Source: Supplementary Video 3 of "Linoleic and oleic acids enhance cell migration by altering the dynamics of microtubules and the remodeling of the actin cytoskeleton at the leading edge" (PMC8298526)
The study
The authors add unsaturated fatty acids to monolayers of the human ovarian cancer line SKOV-3 in serum-free medium, scratch the monolayer with a pipette tip, and examine cell movement, actin and microtubules. Ethanol, the diluent, is the control.

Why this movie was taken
It is the oleic acid (16 µM) member of a set of three, alongside an untreated control and a linoleic acid movie. The cells stably express LifeAct-GFP, which labels actin; it is shown here in greyscale, brighter where there is more labelled actin. Single-panel confocal time-lapse, 60x objective, begun 4-6 h after the scratch according to the movie legend (2-4 h in the methods). Stated interval 3.7 s for 5 min; the file has 50 frames, so it may be shortened or resampled. No clock or scale bar is seen in the frames supplied, and the direction of the wound is not marked.

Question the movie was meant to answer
How do the cell edge and its actin behave over a few minutes in a cell given oleic acid?

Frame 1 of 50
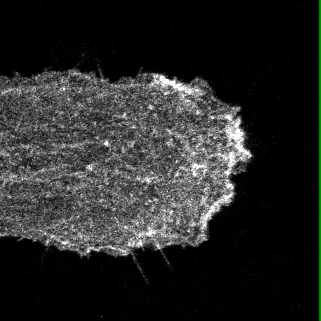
This SKOV-3 cell has gathered actin along its broad free end, which is probably its leading edge, although the wound direction is not marked and one frame cannot show movement. In migrating cells generally, Arp2/3 builds branched actin against the front membrane and pushes it out as a lamellipodium. Adhesions hold the new ground, while myosin II pulls on actin bundles further back and the network flows rearward and is recycled. Where adhesion lags, the sheet can lift and fold back as a ruffle.

LifeAct-GFP is densest in a patchy, ragged rim around the free end, and thin, dimmer flaps extend beyond it at two places. That suggests an edge divided into small protruding or ruffling sectors rather than one smooth sheet, though a folded edge also looks bright simply because it is thicker. Behind the rim lie actin puncta and short strands, then faint bundles running along the cell's long axis, with no heavy stress fibres. Fine straight processes on both flanks could be filopodia or retraction fibres left by withdrawn membrane.

Oleic acid has already been present for hours, so the movie tests how this edge behaves under treatment, not its first response. Any effect of oleic acid needs the control movie for comparison.

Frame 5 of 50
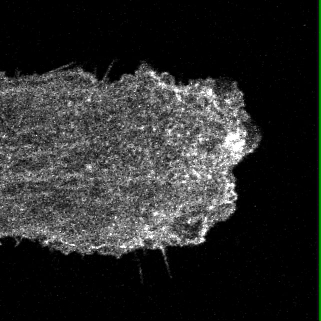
The cell is pushing its free end outward sector by sector, which supports the earlier reading of a leading edge. Over roughly 15 s at the stated interval, a thin sheet first fills the upper front corner, and another then spreads beyond the dense front actin. Lower down, the bright border gives way to a broader, dimmer margin lying further out. Between these sectors a notch persists, and the small flap that sat there withdraws, so local loss accompanies net gain.

The dense front actin gathers into a compact patch that stays nearly in place while the new sheet extends past it. Probably, fresh Arp2/3-built branched network fills the sheet, while the patch is older network, or a ruffle, left behind the new edge. A flap lifting off the substrate could look similar.

The upper flank process swings about its base, so its tip is probably not firmly anchored; that favours a filopodium over a taut retraction fibre.

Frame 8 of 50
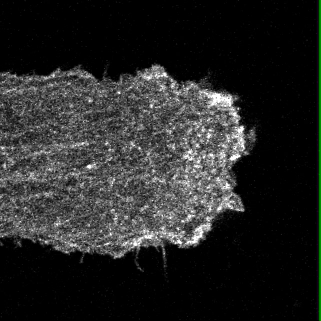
The cell now loses much of its newest ground: over about 11 s at the stated interval, its front sheets fold or withdraw rather than hold. The upper-corner sheet draws back as its actin condenses into a dense patch, consistent with a poorly adhered lamellipodium collapsing into a ruffle. The sheet ahead of the middle front shrinks to a dim flap, partly separated from the cell body, probably because it has lifted out of the confocal plane.

The earlier mid-front patch thins to a narrow rim within two or three frames. A transient ruffle now fits better than older network left behind, although disassembly could contribute. Below the persistent notch, the margin narrows to a pointed flap as membrane beside it retracts, so protrusion there is very local.

One lower flank process bends into a hook, so it is slack, arguing against a taut retraction fibre.

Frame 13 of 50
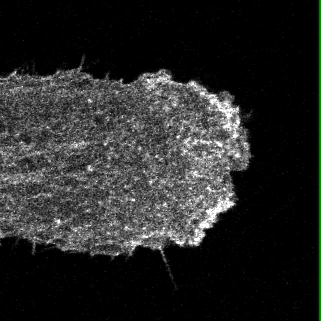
The cell restarts protrusion at mid-front within about 18 s of losing ground there, so its collapses are local and quickly reversed. The detached-looking flap is lost first, while dense actin spreads from the upper corner into a band along the front. In the last two or three frames a thin, dimmer sheet then pushes out beside the band, just above the notch. Renewed branched-actin assembly probably drives it, although a fold flattening back down could look similar.

Below the notch the pointed flap withdraws within two frames, and the lower front then gathers a thick, dense actin rim. This again fits a sheet folding or compacting, but LifeAct brightness cannot separate new filaments from greater thickness. The upper flank repeats the cycle as a dim, rounded lobe swells, then settles back and brightens.

The hooked flank process disappears, while its neighbour appears longer and swings outward, suggesting a filopodium extending or moving into focus.

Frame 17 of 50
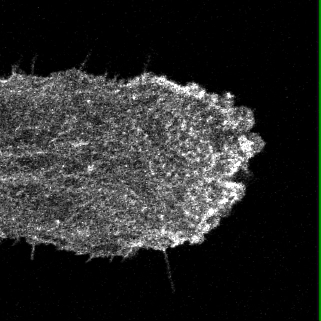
The cell now turns the restarted protrusion into net gain along most of its front, over about 15 s at the stated interval. The mid-front sheet advances through the interval, while a rounded, actin-filled lobe swells beside it near the upper corner, mainly in the last two frames. The lower rim also moves outward, so its compaction did not commit that sector to retraction. Local branched-actin assembly probably drives these separate lobes.

Within the mid-front sheet, a dense actin patch grows but creeps forward less than the edge. It shows no obvious rearward flow, so it could be a ruffle or a dense actin site coupled to adhesion.

At the notch, a rounded pocket with a thin actin outline and dim interior forms, then fades to a faint flap. It may be a small bleb, where membrane bulges before cortex fills it, or a sheet lifting from focus.

The upper flank lobe flattens into a smooth, dense rim, and a fine process appears there, probably a filopodium.

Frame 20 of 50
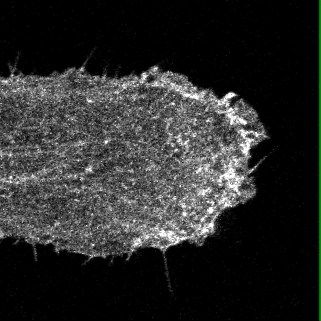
The cell joins separate protrusions into a broader leading sheet over about 11 s at the stated interval. The upper-corner and mid-front lobes merge by the next frame, then their shared edge advances as a thinner, dimmer fan. Dense actin stays close to its old position behind the fan, while a short strand reaches its pointed lower tip. Branched assembly at the membrane probably drives the fan, with the strand perhaps a bundle within it. The upper flank does the same more slowly: a dim sheet spreads past its dense rim, which remains as an inner band.

At the old notch, dense actin fills the gap and the faint flap gives way to a straight process that sharpens and projects forward, probably a filopodium. That weakens the bleb reading.

Gain is still local. A dim lobe advances just below this process, but farther down the margin draws back, leaving a faint haze that suggests some membrane has lifted out of focus.

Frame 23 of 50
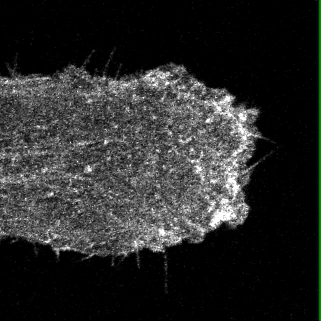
The cell shifts protrusion away from the fan it had just built and refills neighbouring gaps, over about 11 s at the stated interval. The fan's margin draws back unevenly, and its pointed tip becomes a distinct, slightly longer process. That supports an actin bundle within the fan, now probably a filopodium exposed as the surrounding sheet withdraws. Between this process and the one at the old notch, a dim margin fills forward, perhaps as new branched network.

On the lower front, a rounded pocket with a thin actin outline and dim interior appears within one frame. Dense actin then fills it, leaving a solid lobe by the last frame. This order fits a small bleb being refilled by actin, but a lifted sheet folding back into focus could look the same. The lobe just above it recedes.

The upper flank keeps its gain: its sheet swells outward as the inner band becomes more diffuse, suggesting the band was a transient ruffle or was remodelled.

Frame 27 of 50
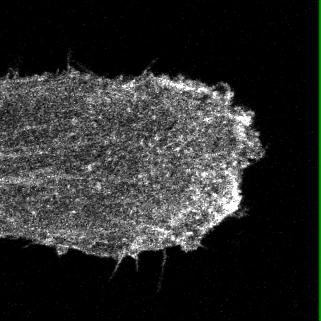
The cell now fills the space between two filopodium-like processes with new sheet while giving up ground on either side, over about 15 s at the stated interval. The mid-front margin advances along the upper process while its exposed shaft shortens and fades, so none projects by the third frame. The margin then widens into a dim lobe that reaches the lower process, leaving a narrow gap near its base and only a faint tip. Probably, branched network grows between actin bundles that become ribs within it, reversing the earlier exposure of a bundle from the fan; the upper process may also have withdrawn or left focus.

The refilled lower lobe does not last: it dims, narrows to a side flap and fades to a haze, while dense actin lines the edge behind it. This suggests folding or lifting with weak adhesion. The upper flank's gain proves temporary too, as its swollen sheet draws back within two frames to a thin, dense rim.

At the upper corner, a small pocket with an actin outline and dim interior appears in the last two frames, either a bleb or a curling ruffle.

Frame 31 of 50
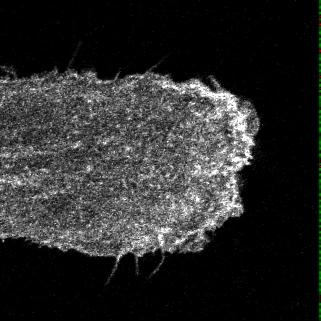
The cell moves its protrusion back to the upper part of the front and lets the mid-front lobe retract, over about 15 s at the stated interval. The lobe that had enclosed the two processes begins shrinking by the next frame and condenses into a dense, jagged edge. Just above it, a thin sheet spreads past the dense band and rounds into a dim lobe by the last frame. Dense actin also closes the gap toward the upper corner, joining the two sectors. New branched network probably drives the sheet, though its thin outline also allows a bleb.

The upper-corner pocket widens, then breaks open into a short, tilted strand above a dense rim. It never fills with actin, which favours a curling ruffle over a bleb.

The lower rim becomes more diffuse without losing ground, so its dense actin was probably an unfolding ruffle or was remodelled. One lower flank process bends, and a bright strand now continues from its base into the cell, perhaps a filopodial bundle rooted in cortical actin.

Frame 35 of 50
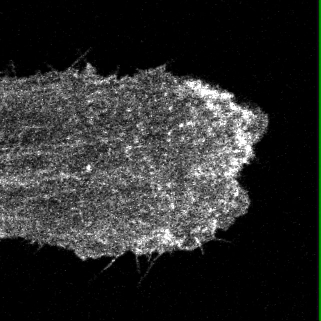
The cell keeps advancing the lobe at the upper mid-front, holding this gain better than many of its recent sheets. The lobe pushes out steadily over about 15 s at the stated interval, with dim actin throughout, and the dense band spreads into its base by the last frame. This favours a lamellipodium over a bleb, probably driven by branched assembly and perhaps stabilised by adhesion.

Next to it, the tilted strand vanishes by the next frame as the upper corner thickens into a dense bar, consistent with a ruffle settling back. Below the persistent notch, a blunt corner creeps outward, then rounds into a dim lobe, mostly in the last frame.

On the upper flank, a sheet spreads around the base of a filopodium-like process, leaving a pointed corner. On the lower flank, two process tips meet, then part as the curved one straightens, suggesting flexible, transient contact. The strand at its base is gone by the next frame, weakening the rooted-bundle reading.

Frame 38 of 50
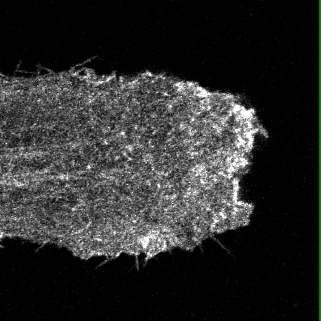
The cell gives back the upper mid-front lobe over about 11 s at the stated interval, so my earlier suggestion that this gain was being held was premature. Dense actin first spreads into the lobe's base by the next frame. Its dim outer part then withdraws, leaving a narrow, hooked flap beyond a dense rim. This fits a weakly adhered lamellipodium folding or retracting, with the flap probably a curled remnant.

Below the notch, the rounded lobe becomes a squarer flap that holds its ground lower down, while the margin above it draws back and straightens. A thin, dense actin line lengthens along that stretch, either an upturned edge or a bundle under tension; LifeAct cannot show which. At the upper corner, a dimmer sheet now separates two dense patches, so the earlier bar was probably unfolding or being remodelled.

The upper flank's pointed corner withdraws. One lower process shortens and its neighbour swings and straightens, consistent with flexible filopodia.

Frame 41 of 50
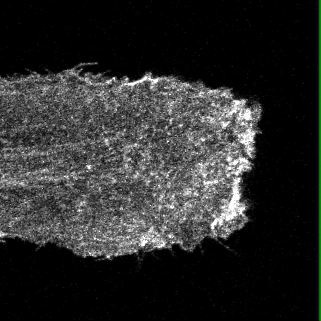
The cell restarts protrusion at the upper front corner while its lower flap begins to fold back, over about 11 s at the stated interval. A thin, dim lobe emerges beyond the dense corner actin, mostly in the last two frames, probably new branched network. The hooked flap beside it shrinks to a stub, as expected if it was a curled remnant being withdrawn.

Below the notch, the dense actin line first holds its shape, then thickens and spreads obliquely across the base of the square flap, whose outer corner rounds and draws back. A broadening, irregular band favours an upturned, ruffling edge over the taut bundle I also considered, although contraction could contribute.

On the upper flank, dense actin near the corner disperses, and a sharp dense rim forms farther back, so compaction is not confined to the front. A process there bends near its tip. Two lower processes converge into one longer strand, which then fades, either retracting or leaving focus.

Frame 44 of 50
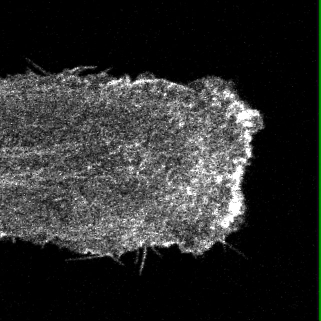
The cell opens a new protrusion around the upper corner, toward the flank, while much of its front settles into a compact rim, over about 11 s at the stated interval. A dim, rounded lobe swells there in the last two frames, probably new branched network, although its abruptness and rounded outline also allow a bleb or a lifting sheet. Beside it, the earlier corner lobe gathers into a dense knob with only a small dim flap ahead, again consistent with ruffling.

The mid-front draws back slightly, making the notch shallower. Below it, the oblique ruffle band shortens from its inner end and concentrates along the margin, leaving a narrow, dim fringe. That fits a fold relaxing or being remodelled.

On the upper flank, dense actin lengthens into a smooth arc, perhaps marking a former edge or a contractile bundle. The lower process I saw fade is sharp again within one frame, which favours its having left focus. Other fine processes appear on both flanks, through extension or refocusing.

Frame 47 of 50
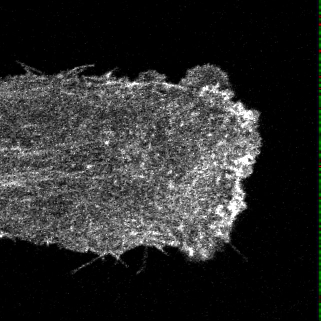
The cell restarts protrusion at mid-front, so the compact rim of the last note was only a pause. Over about 11 s at the stated interval, an actin-filled sheet advances steadily below the corner knob, which spreads out and loses density. Renewed branched assembly probably drives the sheet, with the knob's ruffle unfolding or being remodelled.

The lobe around the upper corner keeps swelling, and a smaller one grows beside it on the flank. Both contain dim actin throughout and enlarge gradually, which favours lamellipodial sheets. However, dense actin persists or gathers at their bases, as old cortex can beneath a bleb, so blebbing remains possible. The flank arc now lies inside the smaller lobe and flattens slightly inward, fitting a former edge, perhaps under tension.

Below the notch, the fringe disappears and the lower margin draws back as its thick rim breaks up, while the lower corner bulges modestly. On the lower flank, one process swings and another bends and dims, again showing flexible processes rather than taut retraction fibres.

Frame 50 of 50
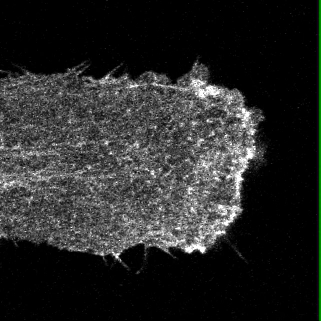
The cell ends the movie giving back most of the mid-front sheet, over about 11 s at the stated interval. The sheet still edges forward in the next frame, then fades to a haze ahead of a dense rim, probably by lifting or folding where adhesion is weak. The old notch flattens as neighbouring margin retracts.

The upper-corner lobe narrows to an angular flap tipped by a fine process while dense actin gathers at its base, favouring a sheet with a filopodial bundle over a bleb. Beside it, a dim lobe fills the gap toward the front, probably new branched network. The smaller flank lobe holds.

The lower corner compacts into a dense rim. The fine process nearby keeps its tip almost in place as the margin withdraws, so this one may be an anchored retraction fibre.

Throughout, this oleic acid-treated cell kept a busy edge whose individual protrusions rarely lasted; attributing that to oleic acid requires the control.

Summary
The cell advances by many short-lived actin protrusions around its free end. Branched actin probably pushes thin sheets outward, and where adhesion fails they fold into ruffles or withdraw. At the stated 3.7 s interval the frames span about 3 min (about 5 min if resampled). Front sheets spread by 15 s and were largely lost by 26 s. Protrusion restarted by 44 s, and separate lobes merged into a fan by 70 s. The fan then retracted while neighbouring gaps filled (about 80–95 s). An upper mid-front lobe grew to 126 s and was withdrawn by 137 s. Late activity moved to the upper corner and flank, and a last mid-front sheet was fading at 181 s. Despite these reversals, the front ended farther out by about 9% of the cell's width on average, most where the upper and lower front had been recessed, so the end became broader and blunter. Faint long-axis bundles stayed in place, so the edge extended without visible movement of the cell body behind it, while flexible, probably filopodial processes came and went on both flanks.

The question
The movie answers this partly. In this cell the edge protrudes locally, ruffles and retracts within tens of seconds. Actin alternates between dim sheets and dense rims or patches (frames 5–8, 17–23 and 35–38). Sheets also spread around filopodium-like processes (frame 27), and protrusion shifts to the upper corner and flank (frames 44–50). Between frames 1 and 50 the visible part of the cell gained about six times as much area as it lost. The untreated control movie differs: its cell has thick stress fibres, a smoother end and little net advance, and its front edge moves about four to five times less per frame. The linoleic acid cell has a busy, ruffling edge much like this one, with a smaller net advance. That fits a fatty acid effect on edge activity, but with one cell per movie, differing in shape and surroundings, it cannot establish one. Nor can this movie separate polymerization from thickness or focus, show adhesions, or relate movement to the unmarked wound.

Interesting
First, the recessed upper and lower front refilled repeatedly and ended well ahead of where they began, although individual sheets failed and the lower front relapsed more than once (frames 1, 8, 17, 27, 50). A few protrusions may leave adhesions that hold ground. In spreading fibroblasts, adhesions along filopodia locally reduce lamellipodial ruffling (PMC4167701). Confidence is high for the gain, low for adhesion. Image paxillin by TIRF alongside edge kymographs.

Second, a smooth actin arc on the upper flank appears by frame 44 and ends inside newer, dim lobes (frame 50). It could be a contractile bundle at a former edge, or cortex left beneath a bleb. Confidence is moderate that it is a distinct structure, low on its identity. Image myosin light chain with a membrane marker, then cut the arc by laser and look for recoil.

Third, pockets with a thin actin outline appear at the edge (frames 14–16, 21 and 26–30). The second filled with actin and the third opened into a strand, so blebs and curling ruffles may coexist. Confidence is low from one optical plane. Fast z-stacks with a membrane marker, plus separate Arp2/3 and myosin II inhibition, would help distinguish them.

